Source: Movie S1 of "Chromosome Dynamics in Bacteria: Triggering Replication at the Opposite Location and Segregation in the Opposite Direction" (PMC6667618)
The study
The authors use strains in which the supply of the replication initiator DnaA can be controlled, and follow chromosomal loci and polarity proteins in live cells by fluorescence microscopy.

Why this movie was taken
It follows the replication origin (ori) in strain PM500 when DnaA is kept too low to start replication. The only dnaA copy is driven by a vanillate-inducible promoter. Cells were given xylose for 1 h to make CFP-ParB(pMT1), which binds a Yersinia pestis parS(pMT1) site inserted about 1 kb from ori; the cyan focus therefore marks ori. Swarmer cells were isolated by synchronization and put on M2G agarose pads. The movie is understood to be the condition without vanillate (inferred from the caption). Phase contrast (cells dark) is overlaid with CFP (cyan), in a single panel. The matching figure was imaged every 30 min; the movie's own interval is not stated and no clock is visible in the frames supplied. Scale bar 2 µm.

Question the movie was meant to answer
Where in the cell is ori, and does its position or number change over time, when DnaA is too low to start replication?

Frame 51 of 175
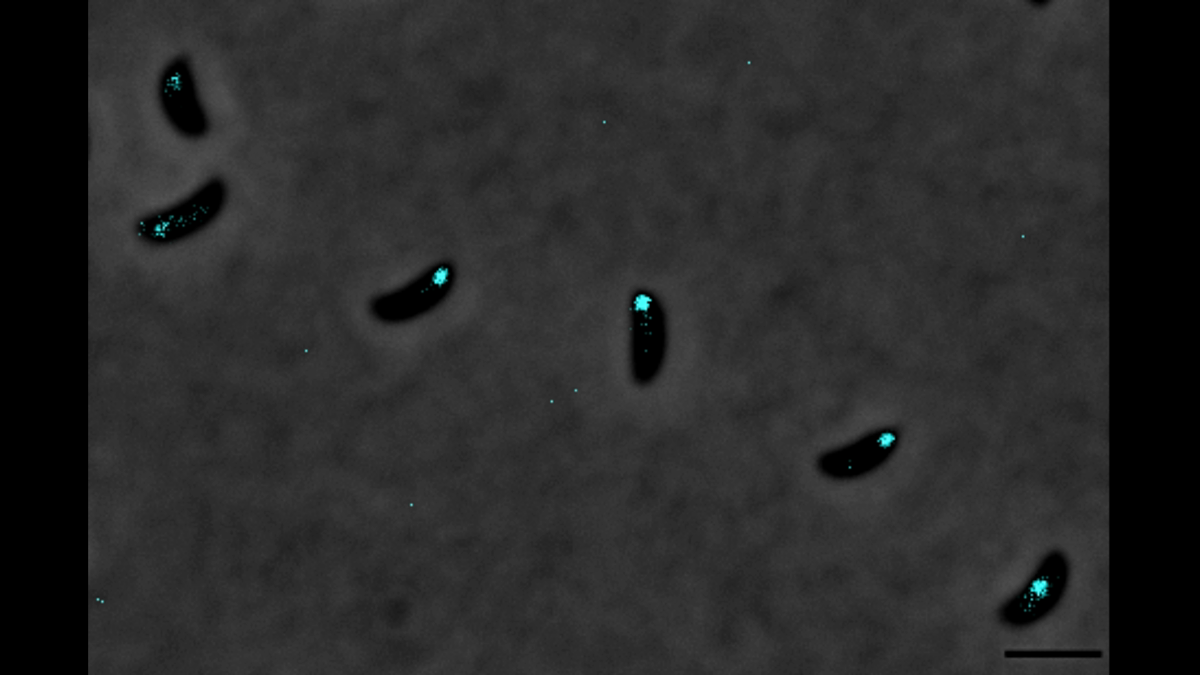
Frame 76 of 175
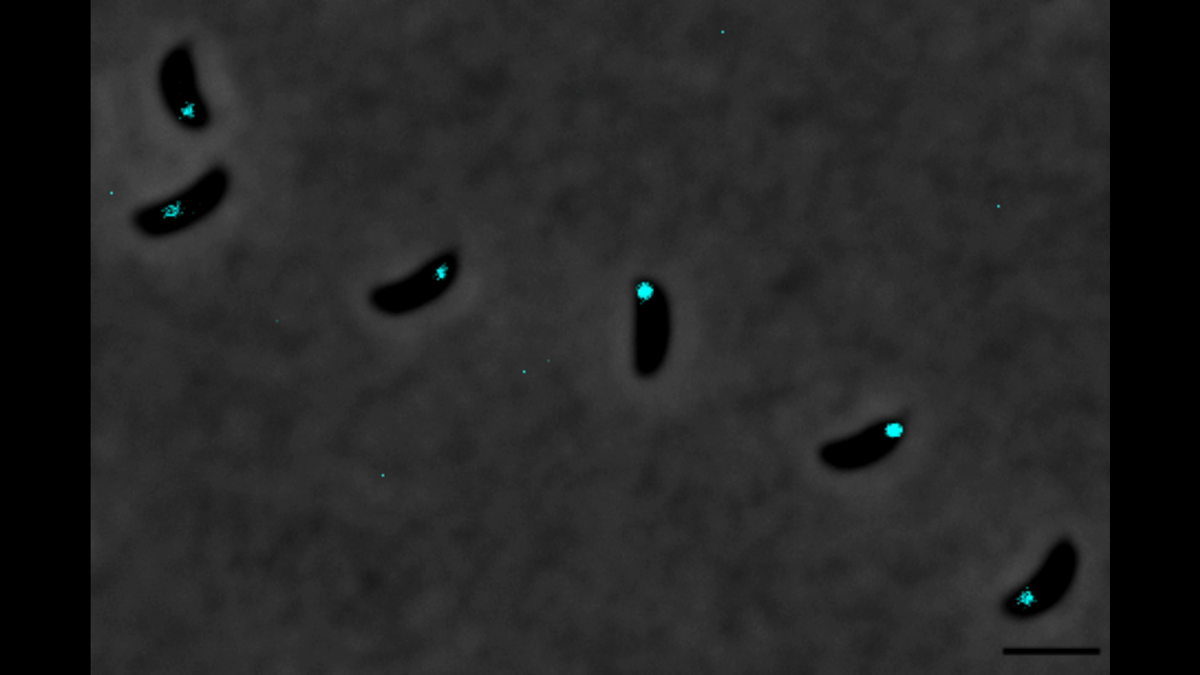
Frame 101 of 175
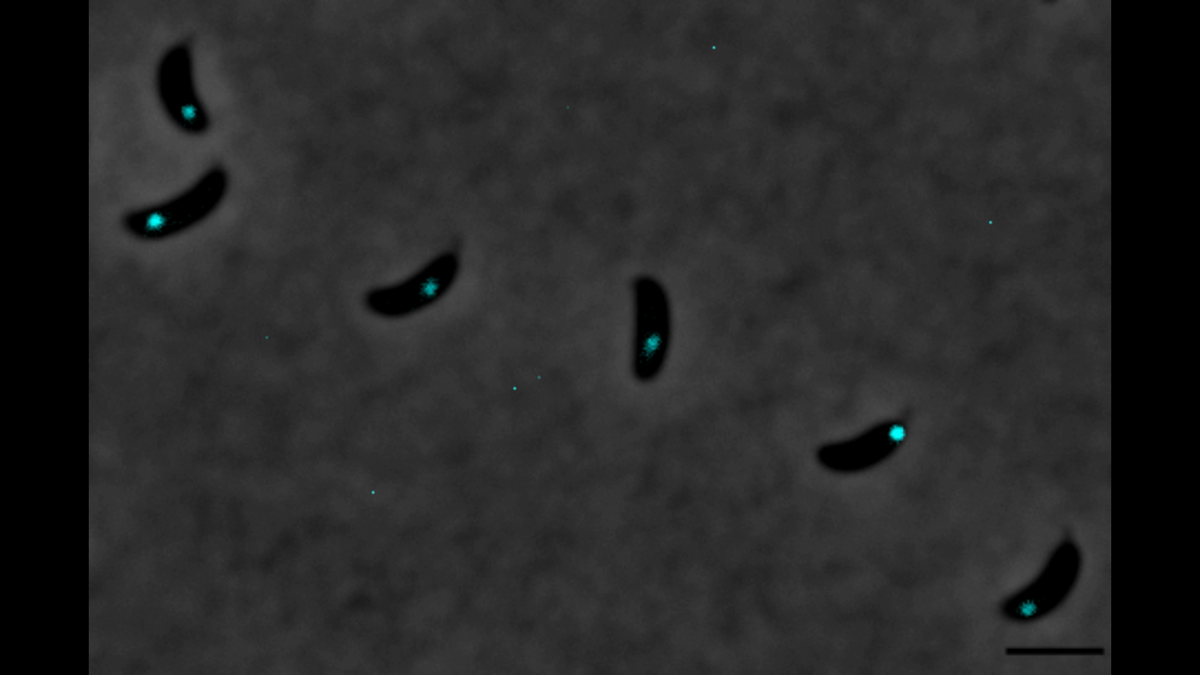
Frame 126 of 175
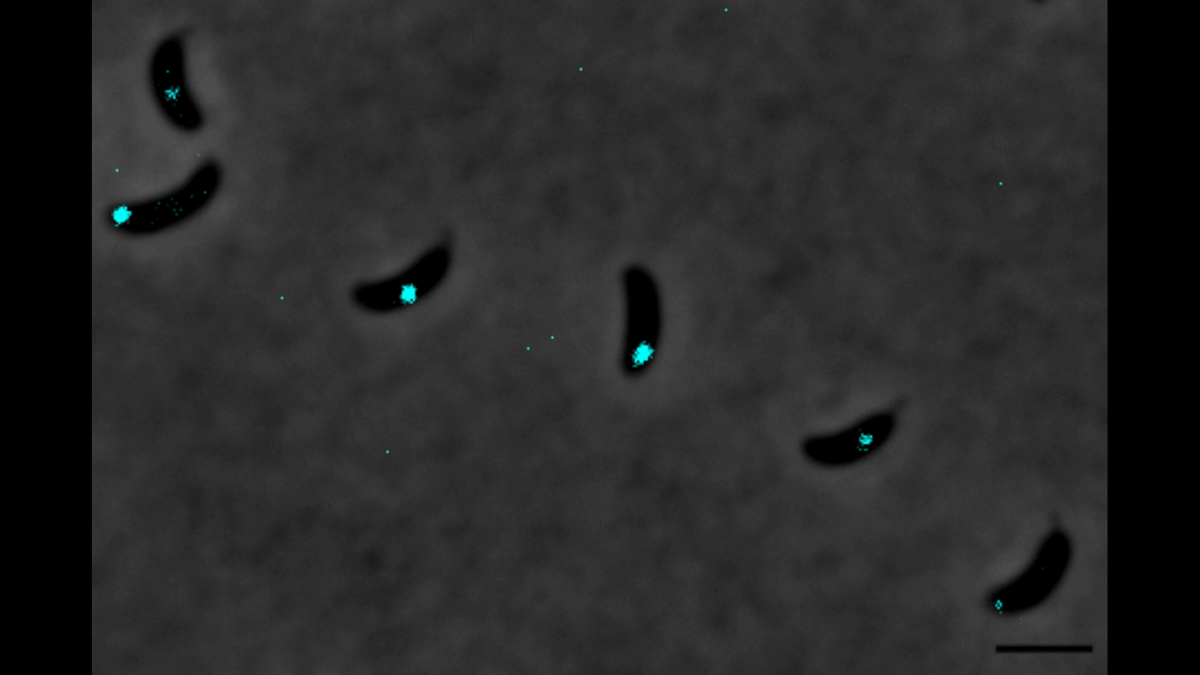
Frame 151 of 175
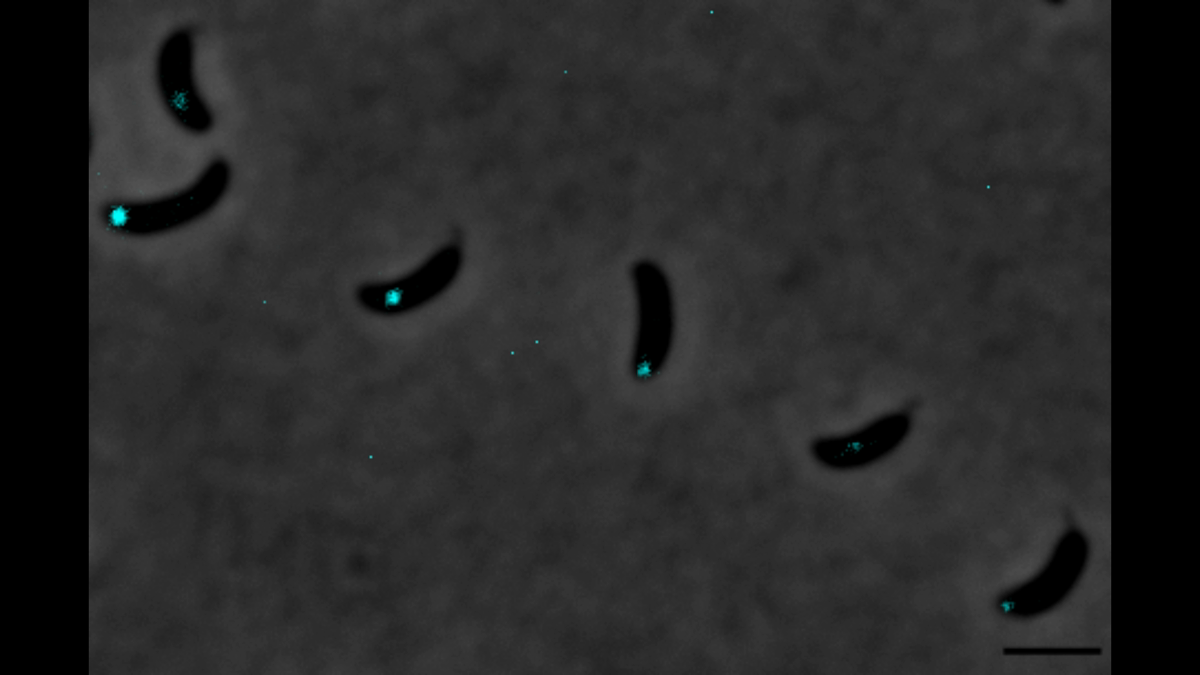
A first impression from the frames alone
Origins that reach the far pole stay there, leaving the original pole without ori. The second cell's ori stays about 0.3 µm from the far pole between frames 126 and 151 while the cell lengthens by about 0.3 µm. The lowest cell's ori stays close to that pole from frame 101 onward, and the fourth cell's joins by frame 151. None returns to its starting pole. Inference: the far pole becomes competent to capture ori, probably through PopZ, while the old pole loses its hold. Capture of the sole ori would reverse the usual ori layout in a non-replicating cell, and perhaps the whole chromosome's.

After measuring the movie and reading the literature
Displaced replication origin parks at the opposite pole
In bacteria that cannot start copying their chromosome, the single replication origin crosses the cell; it reached the opposite tip in three of six filmed cells, but only two of those were filmed again afterwards, and in both it was still there.

The claim's key tests, PopZ imaged with ori, cells lacking PopZ, and longer filming, cannot be made from these movies. The cause of retention is therefore untested here.

A Caulobacter swarmer normally keeps its only origin at the future stalked pole, and a copy crosses only after replication begins. In these cells DnaA is too scarce for replication, yet the single origin crosses. The first reader claimed that arrived origins stay, that the far pole becomes able to hold them, and that the old pole loses its hold.

The movie holds only seven images. In midline measurements of all six cells, three origins reached the far tip. Two of these were imaged again: the second cell went from 0.20 to 0.26 µm from the tip while growing 0.32 µm, and the lowest cell from 0.13 to 0.09 µm. The fourth cell's origin arrived in the last image. None of six returned to its starting pole. These values barely change with outline threshold. Retention is thus 2 of 2, for one interval each.

Several measurements go against a simple reading. The lowest cell was still 0.46 µm away at frame 101. The first cell's origin came within 0.43-0.46 µm and then withdrew to 0.88 µm. The second cell seems to have withdrawn earlier too, but its signal then was scattered and the distance depends on threshold. The second cell's relative position did not change, so its growth does not prove a tether.

The paper already reports the arrangement: about 75% of cells have ori at the new pole at 3 h, and one is shown opposite its stalk. It also looked at the anchor in a related strain. About 90% of cells with the centromere at the new pole have PopZ at both poles, while those with it at the stalked pole mostly have one. ParA's gradient is flipped. This makes ParA transport followed by PopZ anchoring the best inference (about 80%); parking without a tether is the main rival. The same figure argues against loss of the old anchor: PopZ remains there, and once DnaA returns the old pole receives a sister locus. Restoring DnaA, the reader's proposed check, is the paper's main experiment. Reversal of the whole chromosome cannot be judged, as no terminus is marked.

Outside the source, the nearest opened paper links PodJ and new-pole PopZ to ParB tethering in replicating cells. What is left as new is single-cell dwell and retreat, which one clear retreat and two retained intervals cannot establish. The finding is ordinary and already in the source paper.

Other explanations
1) No tether; ParA or nucleoid geometry parks ori at an extreme relative position: about 12%. For: cell 2's relative position constant; only 2 intervals. Against: PopZ at the new pole coincides with the centromere there (Fig. 7A).
2) Slow or random motion sampled too rarely, no capture: about 6%. For: n=2, retreat in cell 1 and a doubtful one in cell 2. Against: 0 of 6 return and the population moves steadily to the new pole (Fig. 2B).
3) Imaging artefact or drift: under 2% for position, since distances are relative to each cell outline and threshold-stable. Held frames inflate apparent dwell.
4) The Y. pestis ParB tag promotes crossing: likely for the frequency (about 75% in PM500 against 37% in PM109; the authors raise it), but new-pole location also occurs in PM109. Fig. S1 tests growth and viability of the tag only.
5) Hidden replication with overlapping sisters: unlikely, not excluded.

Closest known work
Nearest: PMC6667618 (source, opened): same strain, condition and result; what is left over is only per-cell dwell and retreat, which this movie samples too coarsely.
PMC10127582 (opened at passages): PodJ drives new-pole PopZ, and without PodJ ParB is more mobile at the new pole; ordinary replicating cells, so it supports the mechanism but is not the same case.
PMC4234595 (Mera et al. 2014; tried, not in the open collection): known only through the source's citation that low DnaA moves the unreplicated centromere in a ParA-dependent way.
PMC10120649 (opened by keyword, no match; abstract only): ParA's competing attractions to PopZ and DNA in release of parS.

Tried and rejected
Brightness as a sign of capture: rejected, display scale and saturation change between images. Straight-axis distances: replaced by midline distances. Cell 2 at frame 51 as firm evidence of retreat: downgraded, since its distance ranges 0.12-0.44 µm with threshold. S2/S3 as controls for retention: rejected, DnaA restored; touching cells also merge in some S2 masks, so only two clear cells are quoted. Growth at constant pole distance as proof of a tether: rejected, scaling alone predicts only about 0.02 µm change. Literature searches found no closer open paper.

